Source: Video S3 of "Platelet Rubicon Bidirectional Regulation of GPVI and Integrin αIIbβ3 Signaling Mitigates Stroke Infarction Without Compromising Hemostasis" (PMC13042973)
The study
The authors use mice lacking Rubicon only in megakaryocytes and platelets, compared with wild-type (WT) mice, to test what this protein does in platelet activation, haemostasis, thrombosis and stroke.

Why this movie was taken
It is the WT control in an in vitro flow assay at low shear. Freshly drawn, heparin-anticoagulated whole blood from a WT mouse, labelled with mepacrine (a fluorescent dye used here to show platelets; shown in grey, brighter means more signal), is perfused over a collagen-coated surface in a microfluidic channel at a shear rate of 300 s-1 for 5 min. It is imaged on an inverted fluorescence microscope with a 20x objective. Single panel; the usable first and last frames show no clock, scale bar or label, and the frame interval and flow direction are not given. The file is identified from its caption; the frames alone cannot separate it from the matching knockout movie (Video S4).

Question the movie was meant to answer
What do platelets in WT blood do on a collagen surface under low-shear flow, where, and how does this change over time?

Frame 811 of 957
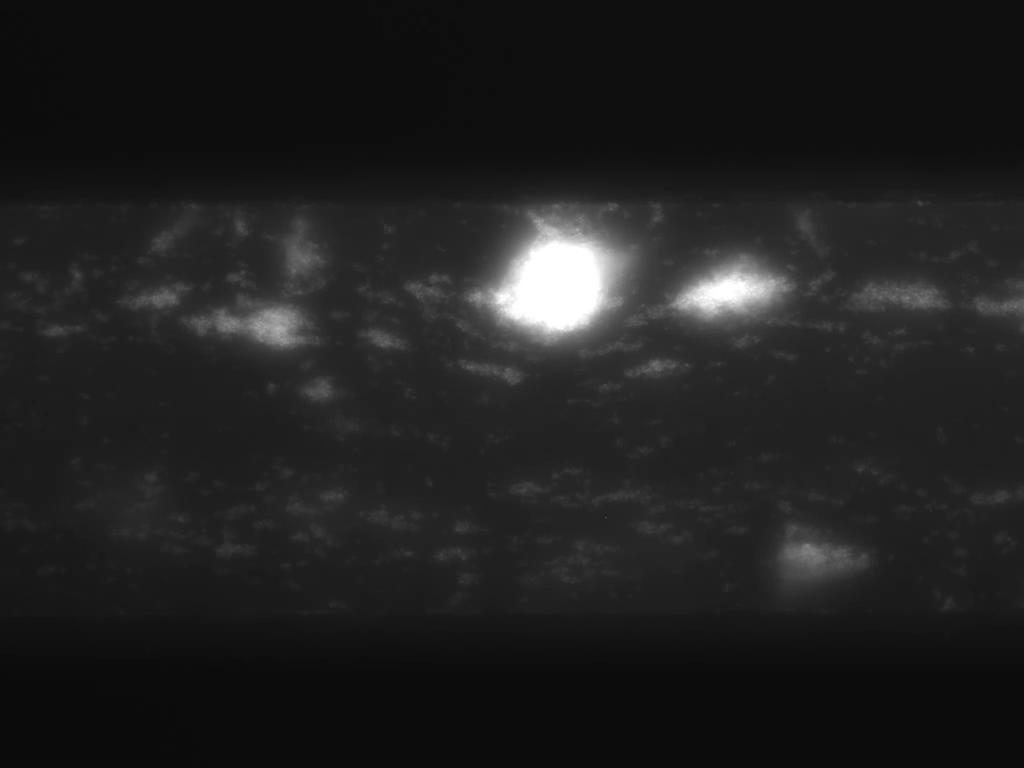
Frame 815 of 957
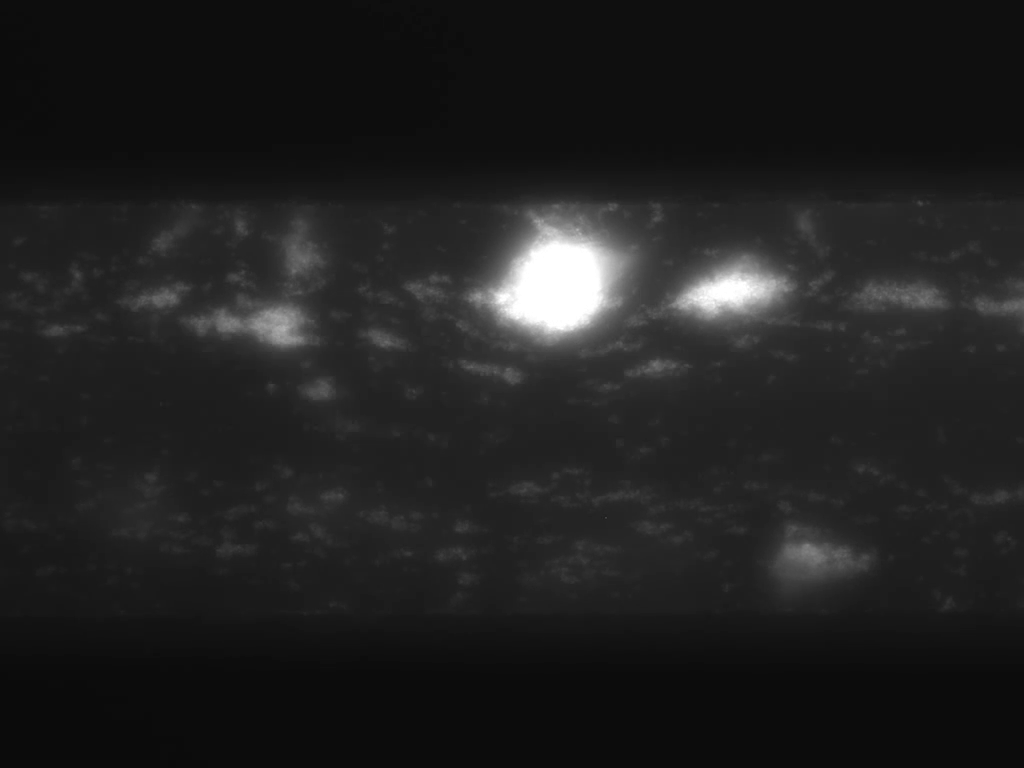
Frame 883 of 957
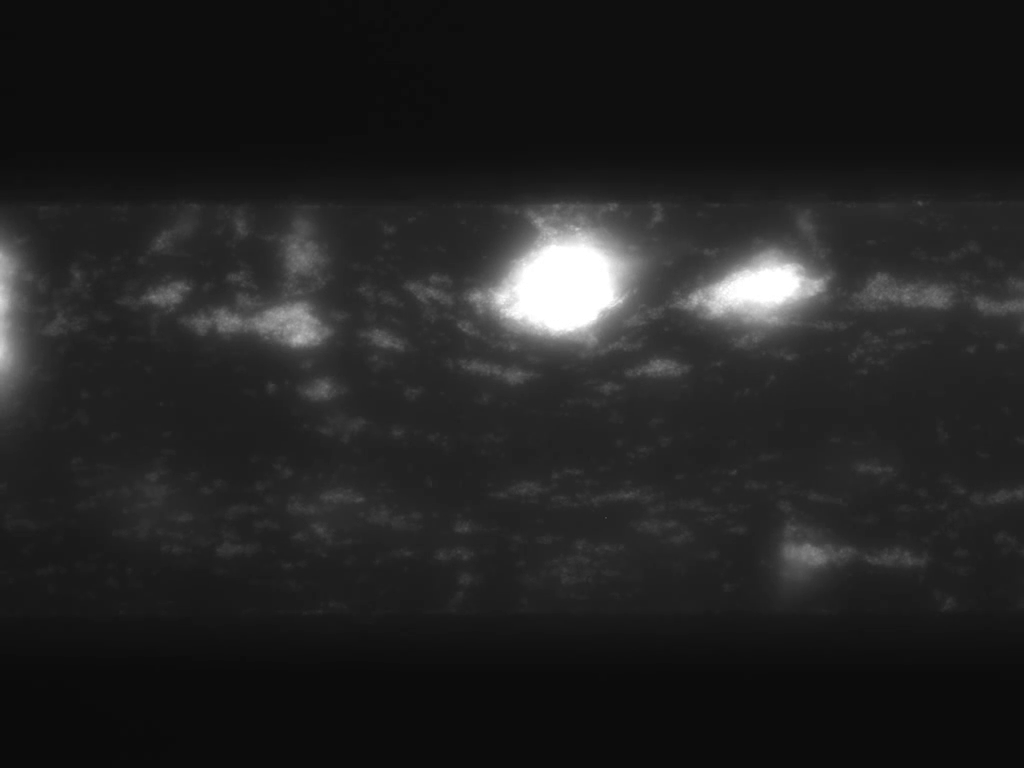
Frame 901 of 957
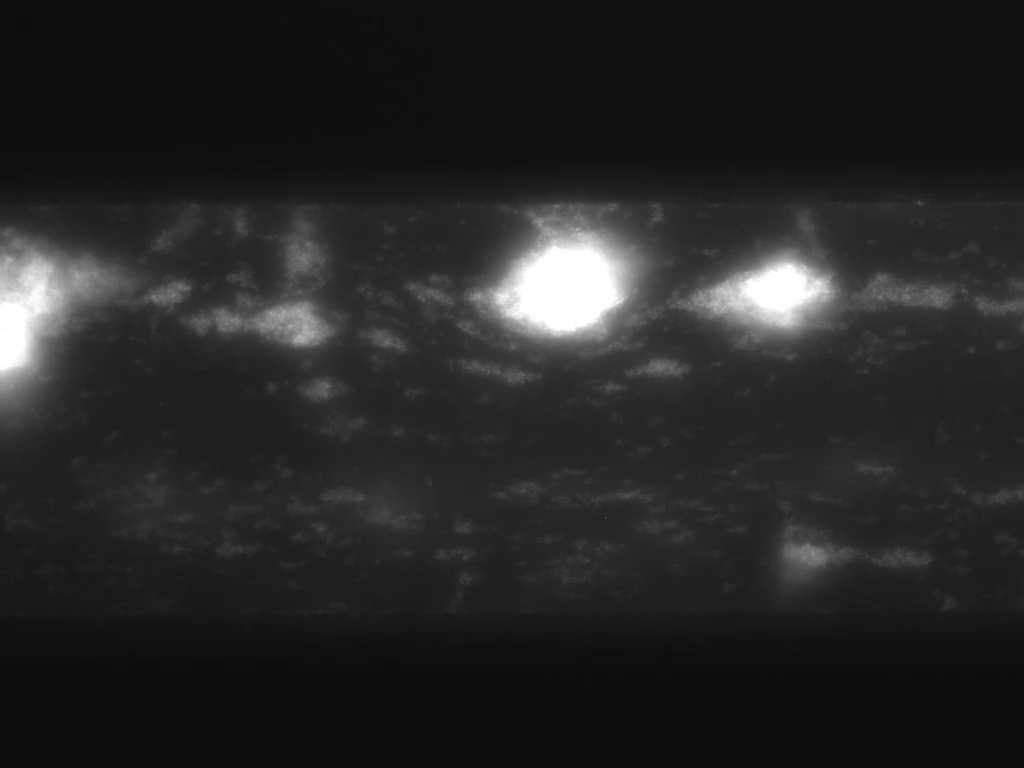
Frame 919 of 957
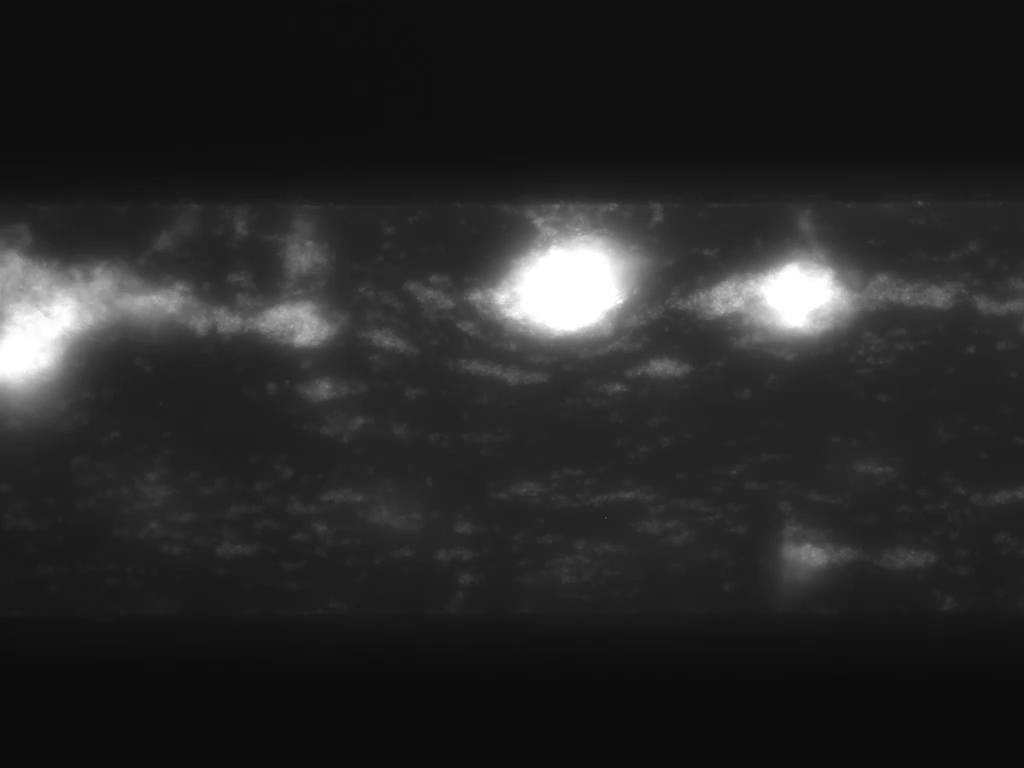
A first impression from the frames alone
Separate thrombi start to yield within the same late window while the main thrombus holds. Seen: after about 260 s of mostly slow growth, several masses in both halves deform close together in time. A bright body sweeps past near frame 813, a large mass creeps in from about 849, and the triangle is pulled out and loses a piece at 867-871. The tapered neighbour turns from a spindle into a rounded head with a trailing tail, mainly between 875 and 919, and the large aggregate's tail is drawn into a strand by 951-957. Small deposits and the main thrombus stay put. Inference: clustering across the channel suggests a shared cause, such as local shear rising as thrombi narrow the lumen, a pressure pulse when an upstream plug releases, or a common height at which drag exceeds αIIbβ3 cohesion. The neighbour was already stretching from about frame 745, so this may be an acceleration rather than a sudden switch, and chance is possible with so few masses.

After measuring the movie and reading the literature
Clots creep, stretch and shed late on
In the last part of this one recording, three of five tracked platelet clots clearly stretch, slide or shed pieces, but the start is gradual and differs with how it is measured, so ordinary growth and drag explain it and a shared trigger is not shown.

A platelet thrombus stays in place only while its bonds outweigh the drag of flowing blood. The first reader proposed that separate thrombi in this wild-type, low-shear run begin to yield together after frame 811 while the main one holds. The central test, a common change point, went against this. Velocity, pressure, height and replicate channels, which the cause would need, are not available.

What is seen is real. Of five masses tracked in this one channel, three clearly stretch, slide or shed after 811. The neighbour of the main thrombus accelerates and becomes a head with a tail. The triangle in the other half lengthens and loses a piece near 868, leaving a strand. A large mass slides in from the left and separates into head and strand. One small deposit stays. The main thrombus is anchored upstream but its downstream edge advances about 32 px, growth included. Static deposits move less than a pixel.

The timing is graded. The neighbour's break falls anywhere from 826 to 866 depending on fit and feature, and the main thrombus and neighbour were already moving earlier. Two of their edges break at 686-690, but other measures of the same masses break between 606 and 774. Changes at 813 are ordinary among 51 test times. This favours separate growth and creep, without excluding a weak common influence.

One hint of such an influence is flow diversion. Fragments blurred into streaks trace the flow, and all five traceable at the inlet after 811 enter low and climb, as if passing round something upstream. But the two earlier upper-half streaks disagree, one level and one climbing on weak contrast, so the diversion cannot be dated before the neighbour's acceleration, nor its effect on drag known.

Comparison movies do not repeat it. At the same shear, 6 of 8 knockout masses move a pixel or less over the late window; two at the left shift a little. The wild-type high-shear lane is still. The knockout high-shear lane creeps and then loses masses almost together, so my measurements do detect collective failure when it happens.

The paper plots only covered area for this assay and discusses instability at high shear and in vivo. Stretching, shedding and lodging of upstream pieces are described in a published model, and emboli from collagen thrombi are routinely counted. This is a single-channel case of known behaviour; coupling through diverted flow is only a lead.

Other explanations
Shared influence from flow diverted by the incoming mass, about 25%. FOR: 5 of 5 streaks traceable at the inlet after 811 climb over x=15-150 (813: 58 px, 835: 64, 877: 83, 897: 41, 903: 28; the last two broad and weak). AGAINST: before 811 only two upper-half streaks can be compared, and they disagree: 683 is level (398 to 398) but 665 climbs 44 px, on weak contrast. The level streak at 725 is in the lower half, so is not a like-for-like control. Diversion therefore began at an unknown time and cannot be shown to precede the neighbour's acceleration; whether it raised or lowered drag on each mass is unknown, and a wake could lower it.
Pressure pulse or plug release, about 8%. FOR: the largest passing body is at 813. AGAINST: neighbour centroid 718.7 to 719.2 px across 813-817, with no step in it.
Common critical height for αIIbβ3 failure, about 5%. No direct evidence; AGAINST: the largest mass keeps its upstream edge while the small triangle sheds.
Artefact, about 2%: static deposits move under 1 px and shedding is visible. Threshold edges do exaggerate motion of a brightening mass.

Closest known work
Nearest: PMC10275038 (opened), a two-phase simulation in which drag stretches and breaks interplatelet bonds, pieces embolise, and pieces peeled from the upstream end lodge, block briefly and move on. Same: growth, stretching, loss, upstream piece. Differs: simulated stenosis under fast flow. Left as new: only a single WT mouse-blood example at 300 s-1, with no new mechanism.
PMC2853564 (opened): mouse or human blood over collagen or plaque, embolising events counted per aggregate at 300-1000 s-1; P2Y12 effects above 500 s-1. Differs: drug or genotype counts, not timing across thrombi.
PMC8745592 (opened): Syk inhibition loosens thrombi and detaches platelets at 1000 s-1; drug, slow.
PMC6627598 (opened): cycle of unstable adhesion and embolism in a 90% stenosis; not low shear.
PMC7037340 (opened): no passage on emboli or detachment found with the terms used.
PMC9604507 (not opened; abstract opening only): reversible αIIbβ3 activation and thrombus instability.

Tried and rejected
Common switch at 811-813: rejected. Common onset at 686-690: considered and withdrawn, because other measures break anywhere from 606 to 774. Drift and defocus: rejected. Fully fixed main thrombus: rejected. Diversion dated by streaks: withdrawn as a dating argument (665 disagrees, 725 is in the other half). S4 also went against a simple 'still' control: one left-hand mass moves about 43 px leftwards from 601 to 953, although its outline varies between frames; leftward is against the arrow of Fig 2G, and its cause was not resolved. Passing-body counts in S4 are not comparable, since they fire almost constantly there. The neighbour's half-maximum peak jumps between sub-peaks. One tracking script and one registration script failed and were rewritten. Flow speed could not be measured.

